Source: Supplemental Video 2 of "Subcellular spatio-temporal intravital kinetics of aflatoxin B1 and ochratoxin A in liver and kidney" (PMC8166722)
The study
The authors use two-photon microscopy in intact livers and kidneys of living, anaesthetised mice to follow two mycotoxins, detected without a label through their own blue fluorescence, and compare how they distribute between tissue compartments over time.

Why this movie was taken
It covers ochratoxin A (OTA) in the liver, for comparison with the kidney. The mouse received TMRE (red), a mitochondrial membrane potential dye used here to show tissue morphology. OTA is blue; some blue auto-fluorescence can exist before it is given. Recording begins shortly before an intravenous bolus through a tail vein catheter. From the file order the dose is 10 mg/kg body weight; a companion movie uses 20 mg/kg. The compartments measured in the paper are the sinusoids (liver blood channels), hepatocyte cytoplasm, hepatocyte nuclei and bile canaliculi. Single panel, 40× water objective; printed clock from 0.0 to 121.0 min over 409 frames. Scale bar 50 µm.

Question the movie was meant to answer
After the injection, in which liver compartments does the blue OTA signal change, when, how strongly and for how long?

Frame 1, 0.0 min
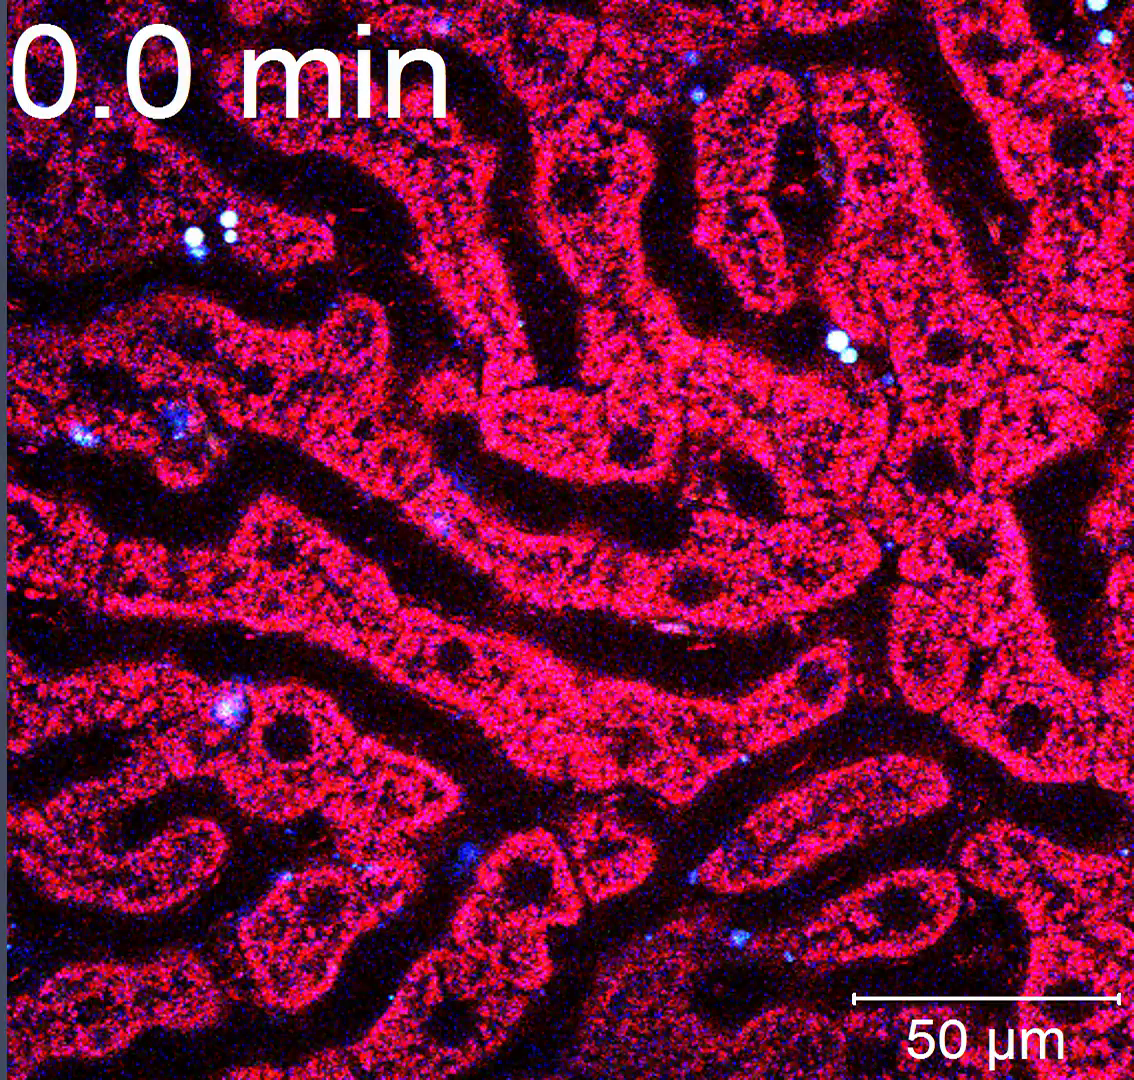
The mouse liver is at its pre-dose baseline, with polarised hepatocytes arranged in plates between blood-filled sinusoids. TMRE accumulates in energised mitochondria, so the hepatocyte cytoplasm is densely granular, while the round nuclei exclude the dye and stay dark. The sinusoids form dark, branching channels about a cell wide. Brief TMRE-bright streaks inside them are probably blood cells smeared by flow during the scan, which would mean the tissue is perfused.

In general, plasma solutes pass through the fenestrated endothelium to the hepatocyte's basolateral membrane, and transporters on the apical membrane export them into bile canaliculi. Some fine dark seams between neighbouring hepatocytes may be cell borders or canaliculi, but no canalicular signal stands out yet. OTA binds albumin tightly, which from other work prolongs its stay in plasma. The bolus therefore tests how fast hepatocytes take OTA up from blood, whether it enters nuclei, and whether it is passed into bile.

The OTA channel is not empty before dosing. Hepatocyte cytoplasm carries three to four times the signal of the sinusoids, probably largely mitochondrial NAD(P)H, whereas sinusoids and nuclei are near background. Any uptake by hepatocytes must therefore be read as a gain over this autofluorescence. The bright droplets and clusters, many along sinusoid edges, precede dosing and so are not OTA; some are probably vitamin A stores in stellate cells, others perhaps lipofuscin.

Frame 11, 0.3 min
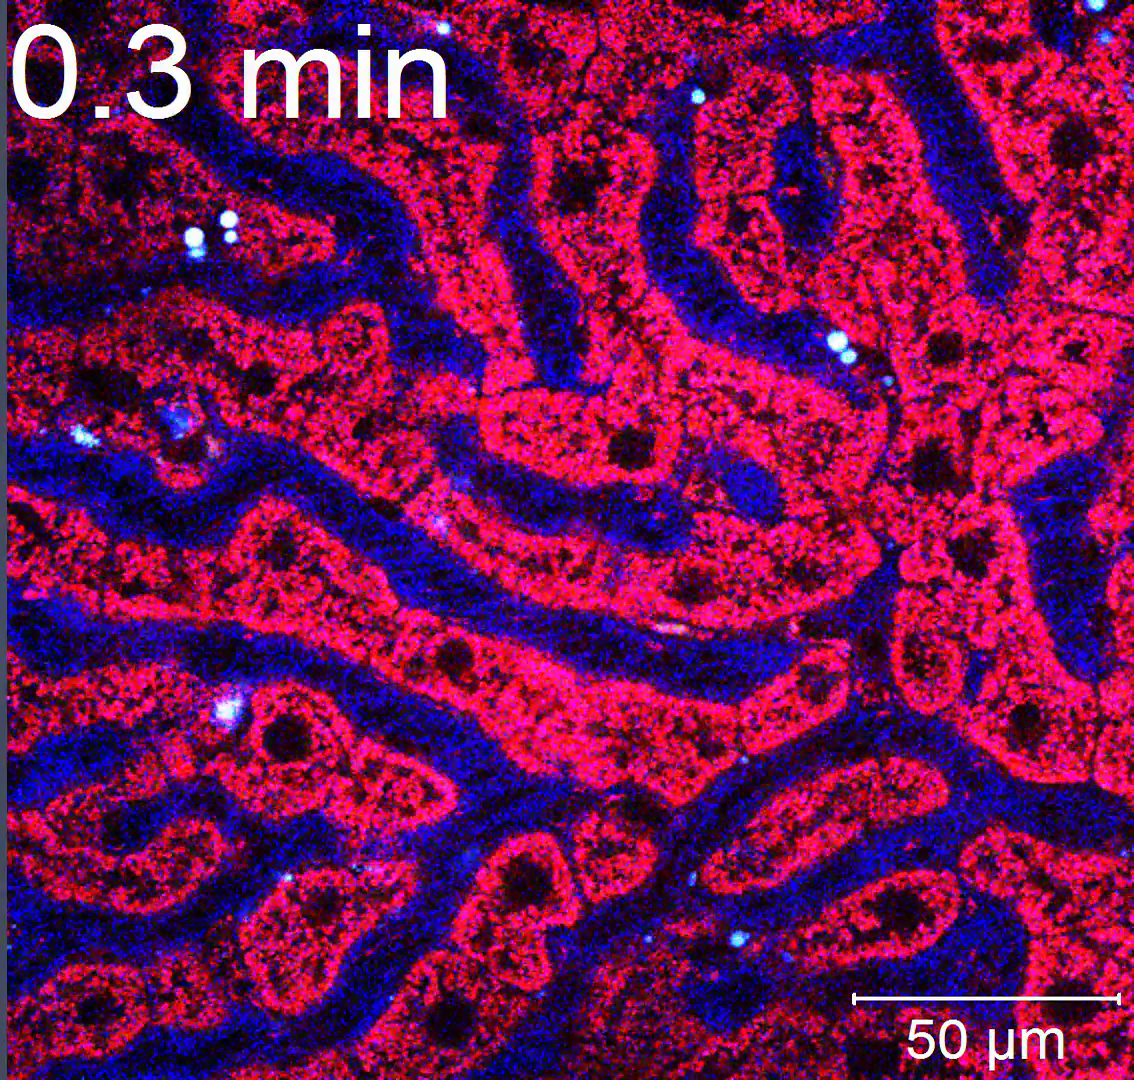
The OTA bolus has reached the liver through the blood and is almost wholly in the sinusoidal plasma. The sinusoids are still dark until about 4 seconds before this frame, then fill over successive scans, unevenly at first: most channels already carry OTA while those at the upper left and lower right of the field are still dark, and only now does the whole network carry it. The signal is still climbing. This order probably reflects different path lengths through a perfused network. Dark streaks along the channels are probably blood cells displacing labelled plasma, as expected if OTA is mostly albumin-bound. Two rounded dark profiles within the plates also fill, so they are obliquely cut sinusoids rather than nuclei.

The hepatocytes have barely changed: their nuclei and the seams between cells stay dark, and the strong new signal stops at the plate edge. Their cytoplasmic autofluorescence holds its pre-dose level to within a few per cent, so the channel can be compared before and after the bolus. Uptake may be starting, but a gain this small could also be blur from the newly bright plasma. TMRE remains mitochondrial, with no clear sign of depolarisation.

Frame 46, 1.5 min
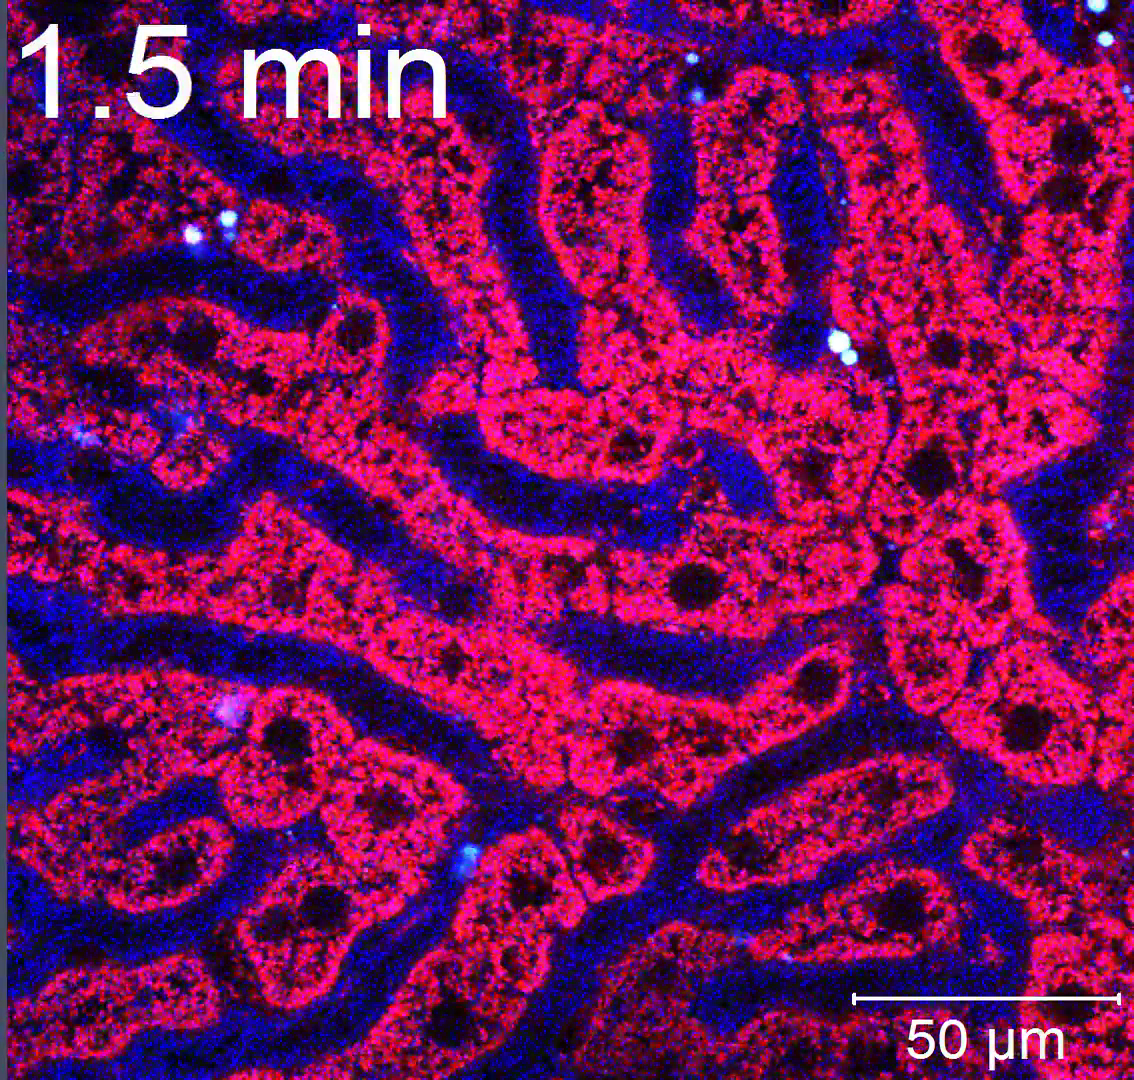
OTA passes its plasma peak and hepatocytes begin to take it up. Sinusoidal signal peaks at 0.4 min, a few seconds after arrival, and by 1.1 min has lost roughly a quarter of its gain over baseline, all in one steady focal plane. This fast fall probably reflects mixing of the bolus through the blood and distribution into tissues. In other wild-type mice given less OTA, sinusoidal signal also peaked sharply, fell and then levelled off (PMC9525345).

Hepatocyte cytoplasm does the opposite. Its OTA-channel signal climbs steadily from arrival to about a sixth above its autofluorescent baseline by 1.4 min, including in gaps between mitochondria. Blur from the sinusoids would have fallen with them, so uptake is the likely cause, although a change in mitochondrial NAD(P)H could add to it. OATPs are known carriers of OTA across the basolateral membrane (PMC9525345), but the movie cannot identify the route. Nuclei remain dark, and no canaliculus has brightened, so neither nuclear entry nor biliary export is detectable yet.

The focal plane moves just before 1.5 min. It opens both rounded profiles into longer channels, supporting their reading as sinusoids, and makes the channels look a little fuller again, so the end of the interval does not show a second OTA rise. TMRE retention shows no clear mitochondrial depolarisation.

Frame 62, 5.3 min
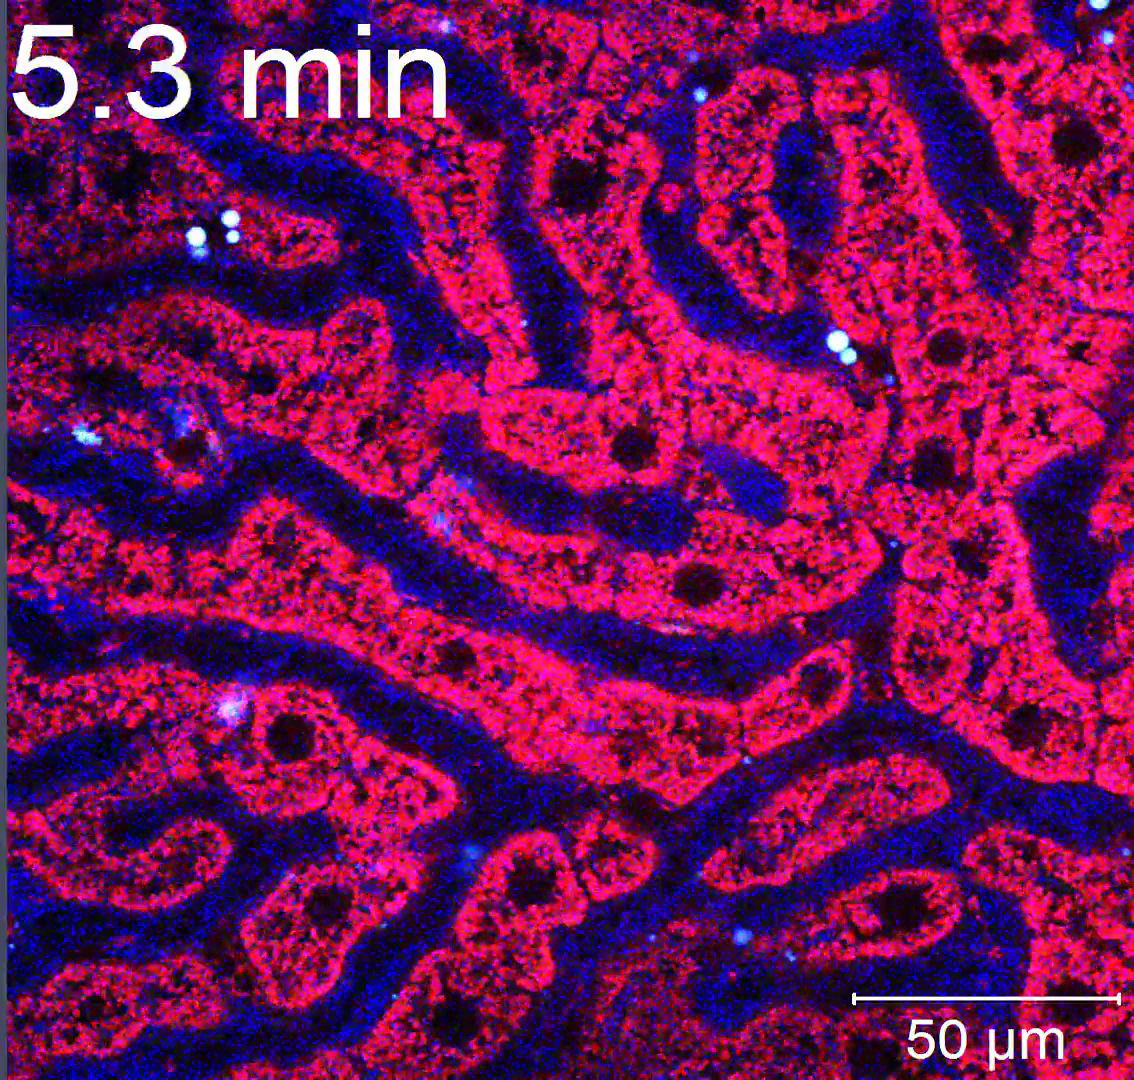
The liver has moved from first-pass distribution into a slower exchange between plasma and hepatocytes. The sinusoids still carry clear OTA signal five minutes after it arrived. They look weaker than at 1.5 min, but the focal plane shifts between 2.7 and 3.7 min and returns close to the one held just after the bolus. In that matching plane plasma stands at about its 1.1 to 1.4 min level, so the fast initial fall has ended and no further loss is resolved.

The hepatocytes keep the small cytoplasmic gain made in the first minute or two, seen in the gaps between TMRE-loaded mitochondria, with no clear further rise. Influx may be limited by the small albumin-free fraction, or balanced by efflux or metabolism; the movie cannot separate these. Nuclei stay dark and no canalicular network brightens, so nuclear entry and biliary export remain undetected. Autofluorescent clusters in the plates change with the depth. TMRE remains mitochondrial, giving no sign of acute depolarisation.

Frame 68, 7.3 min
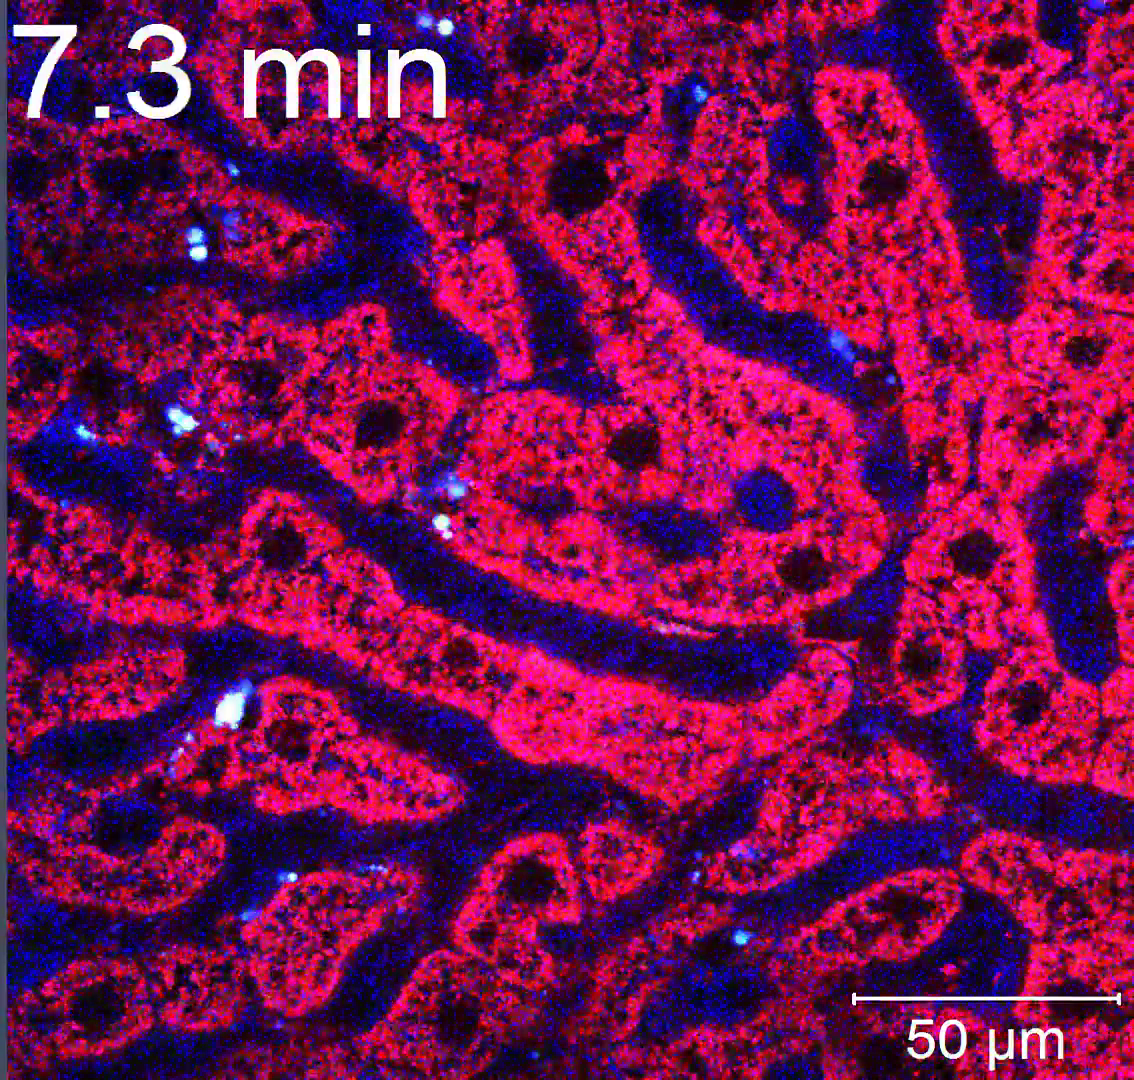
The liver is still in slow exchange, with OTA clearest in sinusoidal plasma seven minutes after it arrived. Many sinusoids look dimmer than at 5.3 min, but the dimming develops with a focal drift that starts about 6.3 min and cuts the vessels at a different depth, so it cannot be read as loss from plasma.

That drift narrows the central sinusoid into separate profiles rather than closing the vessel. The round OTA-filled profile beside it resembles a nucleus, but it is continuous with the elongated channel seen earlier, so it is a sinusoid in cross-section and not nuclear entry. It looks brighter than most channels, perhaps because fewer blood cells displace its plasma. True nuclei nearby remain dark.

Hepatocyte cytoplasm keeps its weak gain in OTA-channel signal without a further rise, and no canalicular network has lit up, so biliary export is still undetected. The newly prominent droplets along sinusoid edges are probably stellate-cell vitamin A stores entering the plane. Mitochondria retain TMRE.

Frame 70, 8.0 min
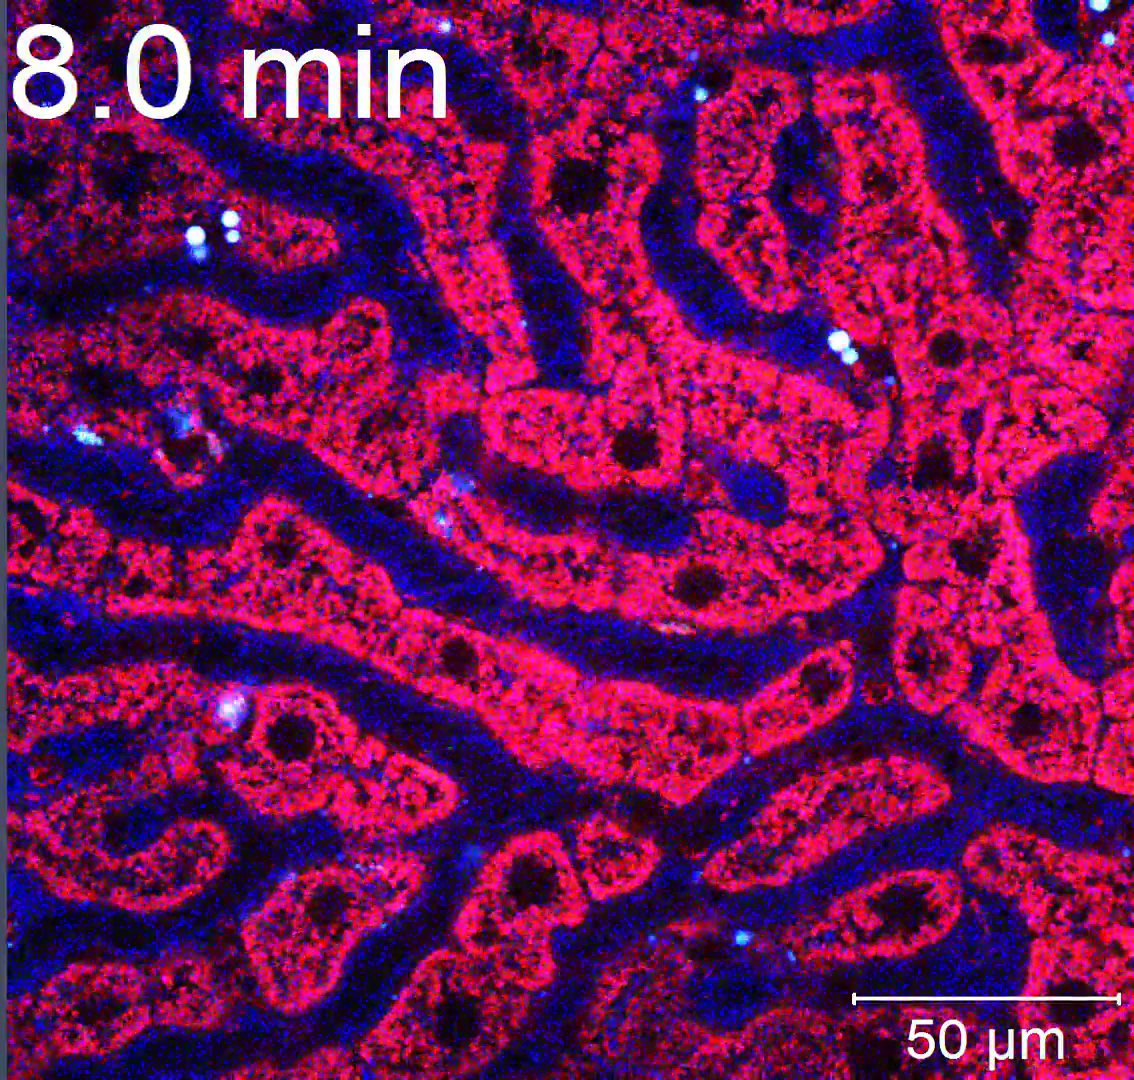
OTA shows no net redistribution over these 40 seconds: plasma in the sinusoids remains the main compartment that has gained it. The focal plane drifts back towards the one seen at 5.3 min, and the sinusoids regain nearly the signal they had then. The dimmer look at 7.3 min was therefore mostly a matter of depth, and the liver still holds a circulating pool, as expected if albumin releases OTA slowly.

The returning plane rejoins the central sinusoid into one channel, and the round OTA-filled profile beside it lengthens into an oval wider than a nucleus. This further supports reading it as a sinusoid. Neighbouring hepatocyte nuclei, including some newly in plane, stay dark. Fine seams between hepatocytes are also dark, so any canaliculi among them hold no detectable OTA.

The paired round droplets that sharpen at sinusoid edges are probably stellate-cell lipid stores coming into focus. Hepatocyte cytoplasm keeps its weak gain in OTA-channel signal, and mitochondria keep their TMRE.

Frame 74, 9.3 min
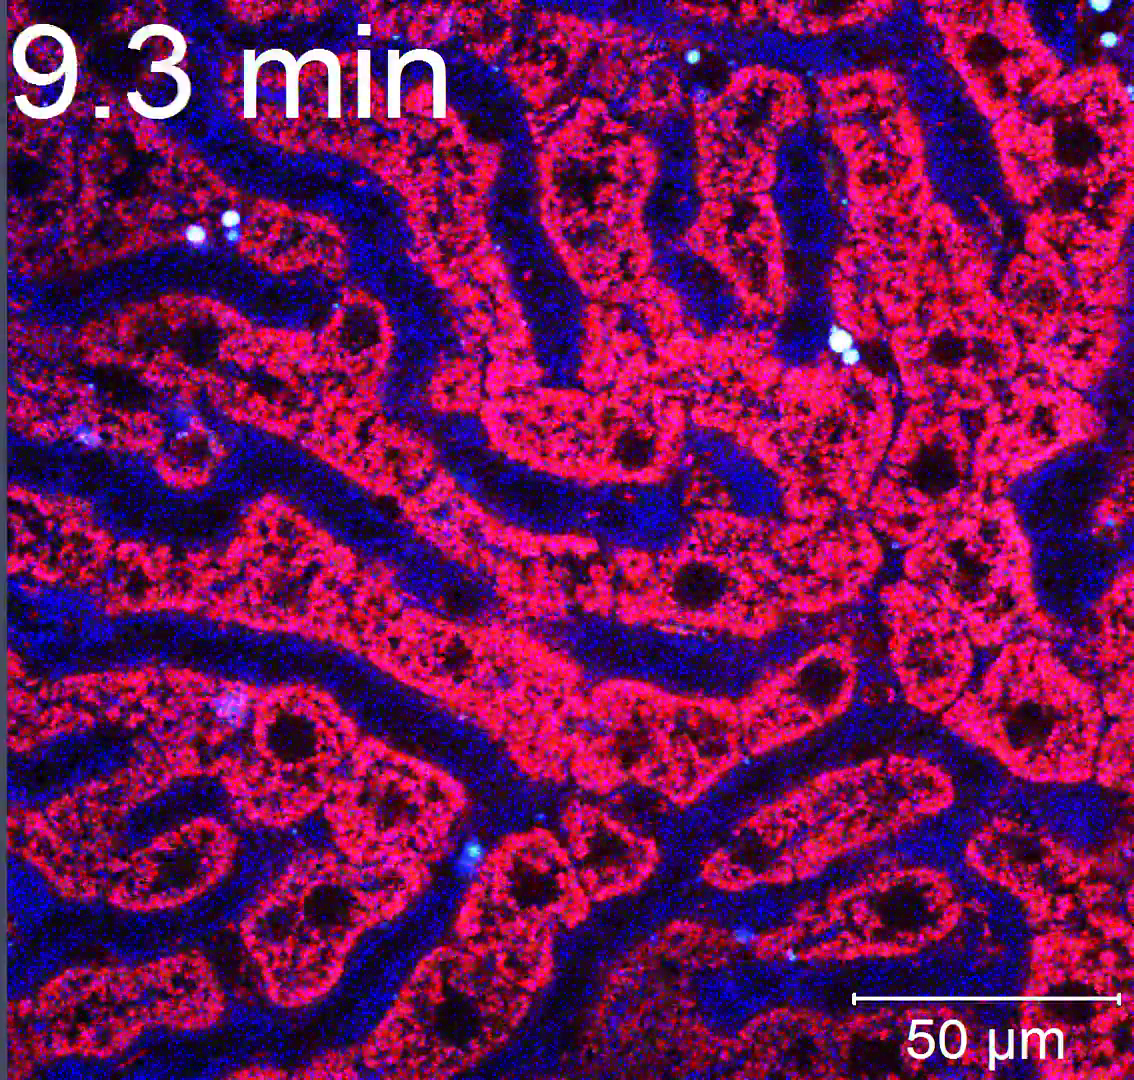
OTA stays mainly in sinusoidal plasma through nine minutes, with no clear net redistribution over this interval. Plasma signal holds near its 8.0 min level, so the albumin-bound pool probably turns over slowly: any loss to hepatocytes and other tissues is too small to see in a minute.

Between 9.0 and 9.3 min the long central sinusoid separates into two segments with hepatocyte cytoplasm between them. Other vessels and plates change shape in the same step, so the optical section has moved; the vessel has not constricted. The oval OTA-filled profile now reads as a curved channel, confirming it as a sinusoid. Several autofluorescent clusters at plate edges fade, most likely because they leave focus.

Hepatocyte nuclei remain dark, and their cytoplasm shows only the same weak OTA-channel signal between mitochondria. The sharper seams between hepatocytes show no bright OTA network, so biliary export remains undetected. Mitochondria retain TMRE, with no sign of acute depolarisation.

